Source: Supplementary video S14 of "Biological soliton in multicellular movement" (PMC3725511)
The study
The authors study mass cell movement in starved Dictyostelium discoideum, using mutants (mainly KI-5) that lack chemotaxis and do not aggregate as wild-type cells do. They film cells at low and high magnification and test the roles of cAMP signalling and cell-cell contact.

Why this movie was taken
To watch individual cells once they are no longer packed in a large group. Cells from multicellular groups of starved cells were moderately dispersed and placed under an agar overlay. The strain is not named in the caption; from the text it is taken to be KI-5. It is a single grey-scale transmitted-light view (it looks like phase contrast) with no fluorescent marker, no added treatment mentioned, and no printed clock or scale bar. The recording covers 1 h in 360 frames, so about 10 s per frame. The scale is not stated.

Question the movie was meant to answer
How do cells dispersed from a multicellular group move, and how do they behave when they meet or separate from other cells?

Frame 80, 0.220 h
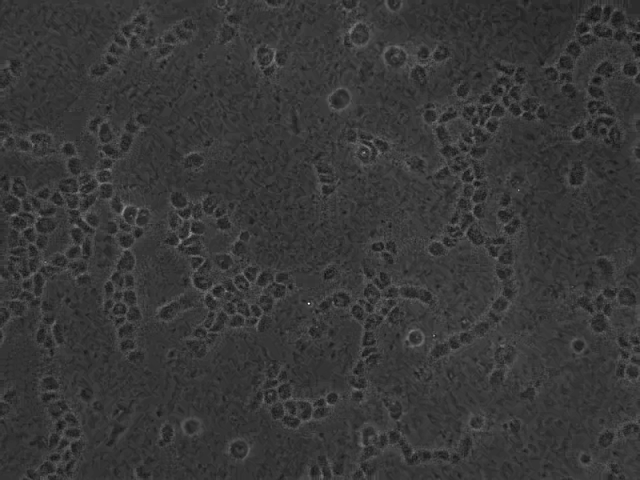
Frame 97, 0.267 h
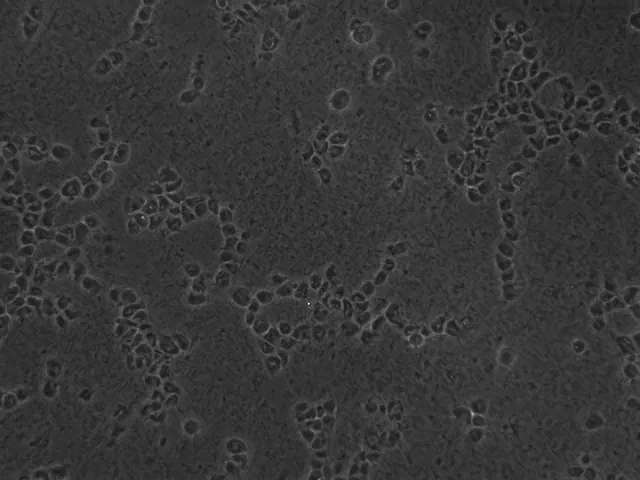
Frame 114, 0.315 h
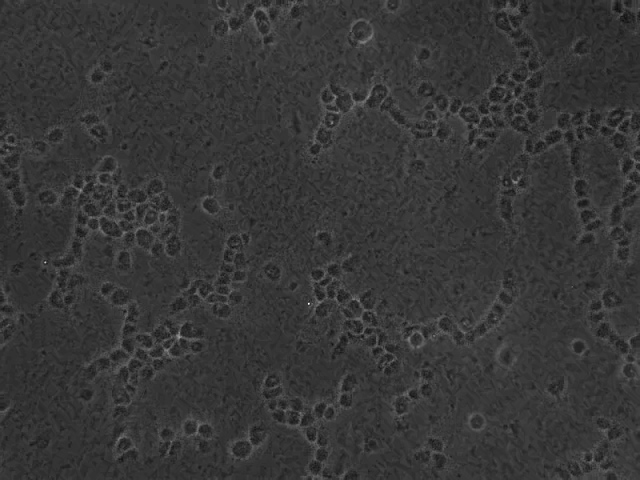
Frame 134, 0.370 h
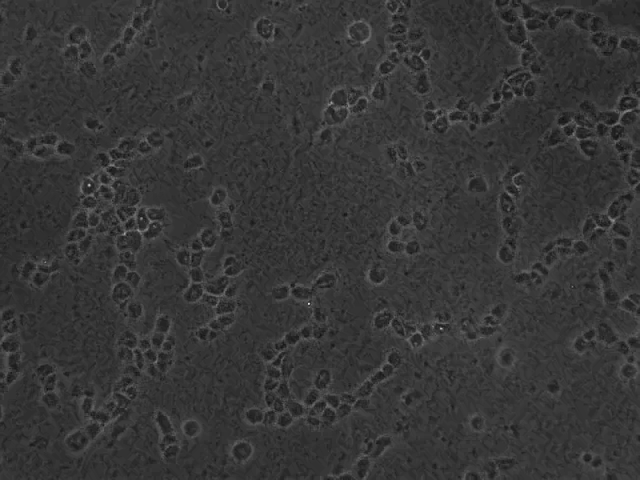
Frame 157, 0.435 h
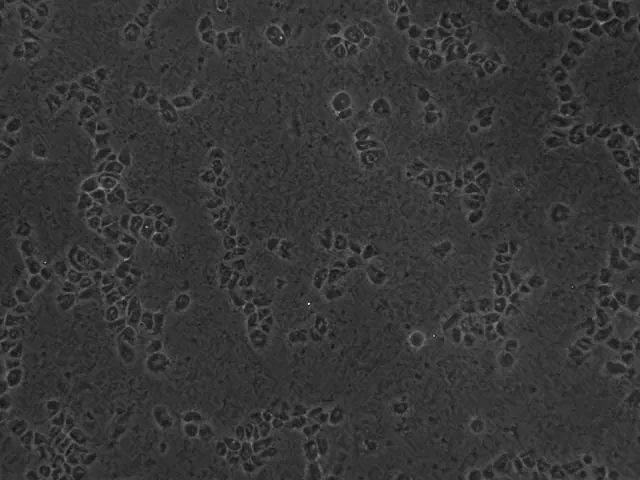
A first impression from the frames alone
Files repeatedly occupy the same narrow lanes, suggesting path reuse. Seen: one-cell-wide files with similar orientation appear along nearly the same line on the far side at about 0.26-0.37, 0.46-0.51 and 0.57-0.60 h, with intervening frames in which the lane is partly or wholly empty. A second lane below the upper loner is reoccupied around 0.20-0.27, 0.48, 0.57-0.66 and 0.74 h. Head-to-tail following explains one file retracing its leader, but not a later file using a vacated lane. Inference: possible causes are a deposited trail, a groove or compressed channel under the agar, or guidance by fixed cells at the lane ends. The sheets are sampled, so continuous low-level traffic could link some visits.

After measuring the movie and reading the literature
Amoebae reuse the same narrow paths after vacancy
In this one film, starved amoebae that cannot follow chemical signals re-entered strips of ground that had stood empty for minutes about twice as often as nearby unused ground, travelling them in both directions, so the surface may hold the paths, although the film cannot show whether the cells made them.

The limits come first: this is one field of one preparation, no other film clearly repeats it (0 of 4 opened), and no test here can show what makes the paths.

Starved KI-5 amoebae cannot chemotax, and their source paper attributes ordered movement to end-to-end contact. Contact lets one cell follow another, but gives no reason for later cells to enter ground already vacated. In this film they do.

A map of where cells moved is a net of one-cell-wide lanes, among them both lanes the first reader named. Separate files pass along the far lane; the lane below the upper loner carries cells both ways and has stretches empty for 8-10 min. One point was overstated: between frames 5 and 358 the far lane as a whole never falls below 15% occupied, and its local gaps are about 1-2.5 min.

Reuse exceeds chance. At equal distance from the nearest cell, ground empty for at least 10 min was entered 1.89 times as often if used before; 0 of 200 displaced history maps reached that. The pattern resembles itself at 30 min, weakens irregularly, and is lost at 55 min. Specimen and lanes drift together, which excludes a camera or lighting pattern.

A stream holding its heading does not explain it. Of 1175 return pairs after 10-20 min, 37% ran with the earlier traffic and 34% against it, versus 27% and 25% expected. Leading cells with nothing ahead turned toward the side visited 2-6 min before in 47 of 65 clear turns. But steering is not shown beyond 10 min: the 2-40 min window gave 11 of 18 and was not significant. Files turning back on themselves were not excluded cell by cell. I infer, at about 0.85, that the guide lies outside the cells.

Who made it is untested. Fading suits a path written by traffic. Against that, later-used ground was already as smooth as earlier-used ground, no residue appears, and future visits also relate to turning (24 of 29 at 20-40 min). I put writing by cells at about 0.45 and pre-existing relief at about 0.4.

S8 shows a slight excess at short gaps and none after 5 min; S9, S11 and S12 could not be tested.

The paper does not report path reuse. Nearest is Myxococcus following furrows it forges under gelled medium. What remains new is the Dictyostelium case, without its mechanism. Washing off cells, rotating the agar, or interference imaging before and after first passage would decide.

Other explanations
1. Pre-existing relief or uneven gap under the agar (about 0.4). For: ground used only LATER is slightly smoother than never-used ground (-0.169; null -0.04, SD 0.067), as is ground used only EARLIER (-0.174; null 0.002, SD 0.088); future visits at 20-40 min relate to turning, 24 of 29, though the turning cell's own later path contributes. Against: memory mostly decays; early background barely predicts later occupancy (correlations 0.14 and -0.12, null SD 0.08 and 0.07); no scratch or ridge seen.
2. The same files continuing, or turning back along their own route, without substrate memory (about 0.1). For: far lane carried nearly continuous traffic; identity not followed across vacancies. Against: vacancies of 8-10 min, leader steering corrected for previous turn. Not simulated.
3. Fixed cells at lane ends as beacons (about 0.05 as main cause). For: a fixed bright speck at the far lane's bend. Against: lanes form a field-wide net. Not tested directly.
4. Imaging artefact (below 0.02). Against: checks.
5. Diffusible attractant trail. Unlikely because KI-5 is reported to lack chemotaxis; not tested. The caption does not name the strain.

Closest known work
Nearest by behaviour: PMC4881031 (opened by keyword). Myxococcus between glass and gelled medium forges furrows and matrix trails that later cells follow. Same geometry and path reuse; different organism, and there the furrows were imaged directly. 
Nearest by cells: PMC7213982 (opened by keyword). KI cells between agar and glass; tail-following on contact makes travelling bands. Needs contact; no path-memory passage found.
PMC13710842 (opened by keyword): KI-5 spirals from alignment; no trail or memory passage found.
PMC12887596 (opened by keyword): Dictyostelium under agar leave membrane trails and migrasomes; a possible deposit, but following not shown.
PMC8257581 (opened by keyword): cells leave long-lived footprints (fibronectin, laminin) that steer later movement; animal cells.
PMC5253354 (abstract only): twitching bacteria follow their own furrows.
Left as new: reuse of vacated lanes, both ways, by Dictyostelium under agar in one field, mechanism unknown. The search covered open papers only, six queries.

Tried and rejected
Unregistered overlap seemed to vanish by 45 min; part of that was specimen drift. Template tracking of loners was unreliable and is not used. The residue test seemed to show smoother vacated ground, but later-used ground was equally smooth beforehand and the within-pixel change after a visit was the opposite sign (+0.19), so no deposit is claimed; brightness showed no difference. Steering beyond 10 min was too sparse, and the 2-40 min window was not significant. First S8 analysis returned nothing and was rerun. S9 and S12 correlations fluctuate irregularly with lag and are not used as repeats. No simulation of persistent files was run; shifted maps, direction of reuse and leader turning stand in for it.

